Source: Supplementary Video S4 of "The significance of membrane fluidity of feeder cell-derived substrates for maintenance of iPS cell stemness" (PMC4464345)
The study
Mouse embryonic fibroblasts (MEFs), used as feeder cells for mouse iPS cells, are treated with mitomycin C (MMC) or fixed for 10 min with 2.5, 5, 10 or 14% formaldehyde (FA). The authors measure the movement of a membrane protein in them and test how well they support iPS cells.

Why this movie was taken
It appears to belong to the single-molecule imaging set. MEFs transiently express EGFR tagged with monomeric GFP; bright spots on the grey-scale image report EGFR-GFP in the basal plasma membrane, seen by TIRF microscopy (488 nm laser, 60x NA 1.49 objective, 25 °C). Five videos match five conditions, so by order this one is probably 10% FA, but no label confirms it. Single panel, 75 by 75 pixels; the green strip at the right edge is unexplained. Images were acquired every 30.5 ms; the interval between movie frames is not stated for this file. No scale bar or clock.

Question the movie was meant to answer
Do individual EGFR-GFP spots change position over time in the membrane of cells treated this way, and if so, how far?

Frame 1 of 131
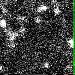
The basal plasma membrane of a mouse embryonic fibroblast carries EGFR-GFP, a receptor tyrosine kinase that crosses the bilayer once. In living cells EGFR alternates between free, confined and immobile states, the last often in clathrin-coated pits (PMC4648588); that mobility lets receptors meet, dimerise and signal. Formaldehyde joins amine groups through methylene bridges and can tie a receptor to neighbouring proteins and the cortex, although formaldehyde alone can leave some membrane proteins mobile (PMC5051640). Whether this cell was fixed is not confirmed: file order suggests 10% formaldehyde, but order is weak evidence. The paper's four companion movies help as references, because most of their spots keep their places throughout, as crosslinked receptors would.

At the start, EGFR-GFP is sparse and uneven along the membrane. A few compact spots stand well above the noise, the brightest at the two side edges of the field, and an elongated one near the top may be two receptors or clusters lying close together. The brighter spots probably hold several receptors, while the broad patch at the left could be loosely grouped receptors or GFP in vesicles just above the membrane. One frame cannot reveal mobility: immobilised receptors should keep these positions, whereas free ones should wander.

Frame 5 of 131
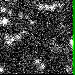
EGFR-GFP is moving in the membrane from one frame to the next, unlike most spots in the companion movies, so this cell is more probably an unfixed, mitomycin-treated fibroblast than one fixed in 10% formaldehyde. The dim spot in the upper middle advances toward the left side of the cell area from frame to frame, while the upper-right spot heads upward and then inward, ending beside the elongated group at the top. The large left-edge cluster shifts only slightly inward and the right-edge one barely at all. These unequal, differently directed movements argue against stage drift and fit lateral diffusion; over so few frames a random walk can by itself leave some spots nearly still.

The broad patch rearranges into shifting lobes, which favours several loosely grouped, mobile receptors over one assembly. A second spot appears beside the lower one; it may have diffused in as dim signal or brightened in place. Closeness here does not show dimerisation, and without a pixel scale or confirmed frame interval the mobility cannot be given a rate.

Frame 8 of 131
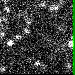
EGFR-GFP receptors shift by different amounts in this membrane, as independent random walks would over a few frames. The broad patch on the left resolves into a compact, brighter lower spot and a dimmer neighbour, while a third lobe seems to shift toward the left edge, supporting the idea of several loosely grouped receptors. The lower spot's brightening could mean receptors converging within one diffraction-limited spot, or membrane settling closer to the coverslip; it does not establish dimerisation. The elongated top group also separates into two spots.

In contrast, the lower pair stays almost in place, though one member is dim by the end, and the upper-middle receptor now drifts only slightly left. Brief trapping by the actin cortex or a coated pit could hold them, but three frames are too few to tell this from chance.

The left-edge cluster loses its compact, bright core and becomes diffuse. Dispersal, bleaching, movement out of view or withdrawal from the evanescent field remain possible.

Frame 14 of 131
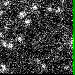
Individual EGFR-GFP assemblies prove short-lived, as expected if many receptors are free to diffuse. The bright lower-left spot broadens, dims and then reads as two neighbouring spots, so its earlier brightening more likely reflects receptors overlapping within one diffraction-limited spot than a stable cluster. The upper-right pair also overlaps again and then draws apart, while the receptor to its left moves leftward and down, mostly late in the interval.

The upper-middle receptor, the spot just above the lower-left pair and the lower pair wobble only slightly, through corral or pit trapping or simply by chance. The dim spot beside the upper-middle receptor is followed from about frame 9 and brightens strongly by frame 14, probably as a receptor nears the coverslip or dim ones converge.

The middle-left receptor fades out without a visible track away, which suggests GFP bleaching or blinking. A cluster brightens at the left edge around frames 9 to 13 and is dim by the end. The right-edge cluster dims and spreads; bleaching or dispersal could account for that.

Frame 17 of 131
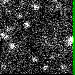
Individual EGFR-GFP receptors take unequal, differently directed steps over these few frames, which fits unsynchronised lateral diffusion. The lower of the two upper-middle receptors slips steadily away from its neighbour, by a little more than half a spot width, while that neighbour dims and shifts less. The receptor near the lower-right corner also creeps leftward. The lower-left receptor, by contrast, stays nearly in place, which brief trapping or a run of small random steps would both produce.

The receptor just above it holds its position and brightness, then vanishes in one frame. Such an abrupt loss suggests a single GFP bleaching or blinking off, though a fast jump is possible. The upper-right pair also fades within two frames.

The right-edge cluster brightens strongly again, so bleaching alone cannot explain its earlier dimming; receptors moving across the image border or changes in membrane height are likelier. At the left edge a second spot appears beside a persistent one, perhaps a receptor diffusing in or a recovering GFP.

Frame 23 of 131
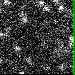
EGFR-GFP receptors that seemed to rest now travel, so the earlier stillness was a pause and not a lasting tether. The lower-left receptor moves about one spot width toward the centre, mostly in a first quick step and a later, slower drift. The upper-middle receptor climbs a similar distance toward the top, and the left member of the lower pair shifts leftward while dimming. These differing directions again argue against stage drift. The other member of that pair and the receptor near the lower-right corner only wobble.

Near the top, a second spot appears within one frame and the two then draw closer without merging; proximity alone does not show dimerisation. The right-edge cluster progressively narrows against the border and dims, which fits receptors leaving the field. The left patch briefly elongates, then splits and fades except at the edge, consistent with loosely grouped, mobile receptors.

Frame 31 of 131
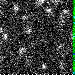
EGFR-GFP receptors keep wandering in steps and pauses, as a random walk does. The lower-left receptor wobbles in place, then shifts more than half a spot width toward the lower centre. The upper-left one moves inward in two steps separated by a pause. Escape from actin corrals or short-lived binding partners could give the same pattern, but these tracks do not need it.

The lower receptor of the upper-middle pair separates toward the field's centre, so that closeness was not a stable dimer. Its final downward jump is uncertain because a faint neighbour already lay there and could have brightened as it faded. The left patch curves, condenses, stretches and condenses again, as loosely grouped mobile receptors would.

The receptor between the lower-left and lower-middle ones stays confined, brightens, then is lost abruptly, probably through GFP bleaching or blinking. The lower-middle receptor again shifts only slightly; its stillness has now lasted the whole record so far, longer than chance readily allows, so a corral, pit or binding partner probably holds it. The right-edge cluster fades almost completely, through exit or bleaching.

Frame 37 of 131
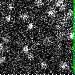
EGFR-GFP receptors travel about a spot width in places while neighbours barely move, a spread that independent diffusion produces over six frames. The lower receptor of the upper-middle pair dips, then climbs toward its partner, which only wobbles; that rules out simple stage drift. The upper-left receptor drifts outward, while another appears at the left edge and moves inward, probably entering by diffusion. The lower-left receptor hardly moves at first, then shifts toward the centre.

A spot reappears between the lower-left and lower-middle receptors, about one spot width from where one vanished, and stays nearly in place. This weakens my bleaching explanation and favours GFP blinking on a receptor that moved slightly while dark, although a newcomer could have arrived there. The lower-middle receptor remains confined. A bright spot appears at the right border within one frame and persists, probably a cluster crossing into view or nearing the coverslip. The lower-right receptor condenses from diffuse signal, then creeps outward.

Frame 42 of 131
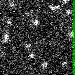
Freely diffusing EGFR-GFP receptors set most of the change, beside one that stays confined. The lower receptor of the upper-middle pair travels slightly more than one spot width inward and upward, mostly after frame 39. Its upper partner creeps toward the top and fades into the noise, so their approach was again not a stable dimer. The lower-left receptor climbs away from its nearest neighbour, which stays almost fixed, as does the lower-middle receptor; the lower-middle one has kept its place longest, so corral or pit trapping is most plausible there.

At the left edge, a receptor moves inward and upward toward a dim one, and an elongated bright patch then forms, probably because the two overlap. The upper-right receptor climbs toward its neighbour, which withdraws to the top border; the climbing signal then spreads into two lobes, perhaps receptors separating. The right-border cluster dims late, through exit, bleaching or a height change.

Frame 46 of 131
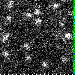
Local wandering continues, and a receptor that had rested for several frames now moves, so its stillness was temporary. The one between the lower-left and lower-middle receptors slides outward by about half a spot width. The lower-middle receptor stays put, and its signal dims for about two frames and recovers in place, as expected if a confined receptor's GFP flickers. The lower-right receptor climbs steadily before spreading and dimming, while the upper-left one climbs mostly in the last two frames.

Near the upper-middle receptor, a diffuse signal condenses into a bright spot, possibly the lost upper partner re-emerging. Another receptor moves down from the top, leaving three close but separate; this does not show oligomerisation.

The right-border cluster, whose dimming I thought might be exit or bleaching, brightens and moves inward, so permanent loss is ruled out if it is the same one. Its neighbour above moves to the border and disappears, probably by exit. A receptor also brightens at the lower left edge and creeps inward.

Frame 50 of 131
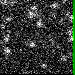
Individual EGFR-GFP receptors wander beside one that stays in place, which points to selective confinement in an otherwise fluid membrane. The lower-left receptor advances toward the centre, covering about one spot width, whereas the lower-middle receptor again only wobbles. It has kept within about a spot width since the start, far less than its neighbours' diffusion would allow, yet its wobble exceeds that of stationary spots in the companion movies; an actin corral, a pit or loose binding therefore fits better than a rigid tether. The receptor between them slides outward while dimming and is lost by frame 49.

The upper-middle trio loosens: the top receptor climbs steadily and the lower one drops late, so their closeness was again no stable complex. The leftmost member dims, then recovers slightly nearer the centre.

The right-border cluster climbs while staying bright, then abruptly spreads and dims after frame 48, leaving signal in two lobes against the border. Loosely grouped receptors separating and partly leaving view would explain this, but withdrawal from the evanescent field could contribute. The lower-right receptor condenses and spreads again almost in place.

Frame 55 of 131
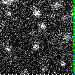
The lower-middle receptor, the one clearly confined so far, creeps about half a spot width toward the bottom border and dims, as a receptor exploring the edge of a small corral might. Other EGFR-GFP receptors travel in different directions: the lower-left one continues toward the centre and then slows, the lowest of the upper-middle group drifts the same way until about frame 53, and the lower-right one drops about a spot width, mostly after frame 52.

The upper-middle pair nearly disappears by frame 52, then a spot returns and brightens, so permanent bleaching is unlikely if these are the same receptors; a newcomer is possible. To its right, another spot appears for only two frames, through GFP blinking or a brief visit to the evanescent field. The left receptor holds position, then vanishes abruptly after frame 53, as one bleaching or blinking GFP would.

Receptors at the right border move inward and then become diffuse, so not all of that cluster left view.

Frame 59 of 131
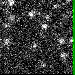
EGFR-GFP keeps exploring the membrane in unequal steps, and two receptors now reverse direction, as expected of diffusion rather than drift or flow. The lower-right receptor, which had been moving down, climbs more than a spot width. It is faint at frame 57, so a replacement by a newcomer cannot be excluded. The lower-middle receptor climbs back about half a spot width after creeping toward the bottom, so it stays within the small area it has occupied from the start, which supports loose confinement.

The upper-middle receptor moves outward in small successive steps, totalling nearly a spot width. The one below it dims and spreads, then condenses almost in place; GFP flicker or rapid local motion within one exposure could do this.

The former lower-left receptor, now near the centre, barely moves after its earlier travel, through brief trapping or chance. The diffuse right-hand signal condenses farther inward, either as one slowing receptor or as overlapping ones.

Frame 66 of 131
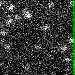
EGFR-GFP receptors separate by lateral diffusion at the left edge, so these neighbours were not held together. The receptor signal there elongates, splits into two by frame 61, and the parts then move apart, one upward and outward, the other downward, ending nearly three spot widths apart. Most of this happens by frame 64, after which both slow. They may have been a brief cluster or simply unresolved neighbours; the split cannot tell which.

The top-left receptor descends about a spot width by frame 63 and then pauses, while the right-hand one also moves down, mostly after frame 61. The lower-right receptor creeps outward, vanishes in frames 64 and 65, and a dim spot returns farther along the same heading, which favours GFP blinking on a moving receptor, though a newcomer is possible.

The central receptor hardly moves until it dims and spreads in the last two frames, so confinement remains possible there. The lower-middle receptor shifts slightly, then fades after frame 64, through bleaching, blinking or a height change, ending the longest confined track of the movie so far.

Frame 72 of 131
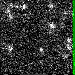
Receptors near the top left separate by lateral diffusion, again showing close EGFR-GFP neighbours parting. The elongated signal there resolves into two by frame 68. The upper member then mostly climbs after frame 70, while the lower one slips down and outward, dims and is lost by frame 71, through bleaching, blinking or a height change.

The right-hand receptor covers about one spot width toward the right border, turning upward after frame 69. The central receptor, which had spread and dimmed, condenses again almost in place, so flicker or fast local motion explains that better than loss. It then dips and doubles back to the right, so its confinement was loose or temporary.

A receptor near the right border moves outward and merges with the signal there. Two lobes are distinct again at the end, so the overlap need not mean binding. The lower-right receptor climbs, then moves inward in the last frame. At the lower left, signal nearly disappears before condensing at frame 70, perhaps a blinking receptor or a newcomer.

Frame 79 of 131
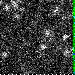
EGFR-GFP receptors move widely and in different directions, as in a fluid membrane and unlike the mostly stationary spots of the companion movies. The right-hand receptor, last heading toward the right border, turns back and drops inward by more than a spot width, a reversal that fits diffusion better than flow. The lower-left receptor travels a similar distance down and outward in small successive steps. The central one dims, brightens and creeps only about half a spot width upward, consistent with brief confinement or chance.

At the top left, four receptors are distinct by frame 74. One holds nearly still from frames 73 to 75, then is gone by 77, through bleaching, blinking or leaving the evanescent field. Its lower-left neighbour later drifts toward the centre.

The upper receptor at the right border moves inward, nearly disappears at frame 75, then is bright nearby at 77, which favours blinking or a brief height change. The lower-right receptor's apparent shift toward the border could instead be replacement by one seen there earlier.

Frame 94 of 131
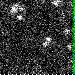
Receptor encounters dominate this interval, and they look transient, as free lateral diffusion would produce. Two EGFR-GFP receptors near the centre approach from above and below, lie side by side by frame 84 and partly overlap at 87. They then separate to about two spot widths at 89 before closing again by 94. A stable dimer should not open like this; chance re-encounter or a shared cortical corral could. Both are dim around frame 88, so a newcomer cannot be fully excluded. Their travel also shows that any confinement there was temporary.

At the top left, loosely grouped receptors condense into one bright spot by frame 87, elongate, then resolve into three by 94, so that clustering was reversible too.

The upper-right receptor descends, is missing at 87, then is bright higher up and nears the top border, through GFP blinking during movement or replacement by a newcomer. The lower-left receptor is lost after 81, through bleaching, blinking or exit. The lower-right receptor moves inward, then becomes diffuse; the final border spot may be a different receptor.

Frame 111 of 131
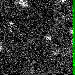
The two central EGFR-GFP receptors part again, so their encounter was probably a chance meeting between diffusing molecules; the shared corral I allowed for, if real, was leaky. Their signals overlap through frame 100, separate by 103 and end nearly three spot widths apart. The lower receptor makes most of that journey by frame 108, heading toward the lower right, then pauses, while the upper one moves outward and doubles back. Overlap hides which receptor is which, but either way the pair was no stable dimer.

The top-left group also disperses: one part reaches the top border, while another drifts down and outward, as unlinked receptors would.

The lower receptor at the right border is absent at frame 97, then visible again by 99 and creeping downward until 105, so blinking or a brief excursion out of view is likelier than bleaching. The one above it is lost at 96 and 97, then a spot appears nearby at 98 and signal later persists at the border, either the same receptor or a newcomer.

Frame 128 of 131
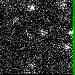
EGFR-GFP receptors remain mobile late in the movie, so free diffusion is not a brief exception in this membrane. The central receptor lingers until frame 117, then climbs more than a spot width by 122 before dimming and spreading with little further travel. The one below and to its right moves toward the right border by 117, pauses as a bright spot at 119, then becomes diffuse; the spot seen higher up at 128 may be the same receptor or a newcomer. The left receptor drifts outward until 122, then reverses inward, as expected of diffusion rather than flow.

The top receptor hardly moves until frame 119, then travels inward, so any confinement was temporary. Another appears at the bottom border and climbs until 125, probably having diffused into view.

Signal at the right border is lost and regained repeatedly, which favours border crossing, blinking or height changes over bleaching. Such sustained travel fits a living, unfixed membrane; 10% formaldehyde would have to have left almost every receptor untethered, which seems unlikely beside the stationary spots of the companion movies.

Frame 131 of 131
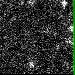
EGFR-GFP receptors still diffuse in the membrane as the movie ends. The top receptor climbs about one spot width toward the border, step by step, and the lower receptor at the right border climbs a similar distance while shifting outward, mostly after frame 129. The upper one there climbs somewhat less. Several receptors share this upward heading, which would hint at drift or local membrane flow, but the bottom receptor stays nearly fixed as it brightens, so whole-field drift is unlikely. It had climbed until frame 125, so it is not permanently held.

The central receptor condenses brightly at frame 129, then dims with little travel, so its earlier dimming was not bleaching if this is the same receptor; flicker or height changes fit better. The left receptor fades into the noise.

The movie thus answers its first question: spots do change position, by one to several spot widths, and hardly any stays put. Most spots in the companion movies do stay put, which is the contrast fixation should produce. Without a scale, absolute distances remain unknown.

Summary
EGFR-GFP is a single-pass receptor in the fluid basal membrane of a fibroblast, and in this movie nearly every receptor diffuses. By frame 5 some spots moved in different directions. Neighbours at the left edge parted by frame 66. Two central receptors met, separated and met again (frames 84–94), then ended nearly three visible spot widths apart by frame 111. Taken together, the mean squared displacement grows in proportion to time for at least 15 frames, as free diffusion predicts, and most pauses are no longer than chance gives. The lower-middle receptor is the clear exception: through frame 64 it stayed within about a spot width, probably in a corral or pit, while still wobbling. Detected spots fall from about 14 to 6 per frame, probably partly through GFP bleaching. If every movie frame is one 30.5 ms acquisition, the record lasts about 4 s, but this is unconfirmed.

The condition is probably not 10% formaldehyde. In the four companion movies most spots stay in place for their whole tracks, as crosslinked receptors would, whereas here none of the longer tracks is stationary. The mitomycin-treated, unfixed cell is the likeliest match, though no label confirms it.

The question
Yes, individual EGFR-GFP spots change position: frames 46–50 (lower-left receptor), 61–66 (left-edge split) and 103–111 (central pair) show travel of one to nearly three visible spot widths. Over 15 frames the typical (root-mean-square) displacement is a little under twice a spot's width at half maximum. Differing directions and reversals argue against stage drift. "How far" stays relative without a scale bar. If that half-maximum width is 0.2–0.3 µm and frames are 30.5 ms apart, the diffusion coefficient is roughly 0.07–0.16 µm²/s, near the 0.11 µm²/s reported for unstimulated EGFR-GFP in living CHO cells (PMC6076334). Speed alone does not exclude fixation, since another receptor kept about 0.07 µm²/s in 1% paraformaldehyde (PMC5051640); the contrast with the companion movies is the stronger argument. Neighbouring frames share noise, so very brief events are timed only to within a frame or two, and blinking, overlap and newcomers make long tracks uncertain.

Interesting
First, one receptor was confined while its neighbours roamed. The lower-middle receptor's displacement levels off after a few frames, and simulated diffusion at the average rate almost never stays so close for 64 frames. It also wobbles more than stationary spots in the companion movies, so a leaky corral, a pit or loose binding fits better than a rigid link. I am fairly sure of the confinement and unsure of its cause; a clathrin marker and actin disruption would help.

Second, close receptors part again, most clearly the central pair. I am fairly sure they separated, less sure they ever touched. Two-colour EGFR tracking, with and without ligand, would test binding.

Third, some spots vanish and return nearby, especially at the right border (frames 75–77 and 97–99). GFP blinking, height changes or border crossing could explain this, and none is established. A wider field, a brighter dye and a second membrane marker recorded at several TIRF depths would distinguish them.

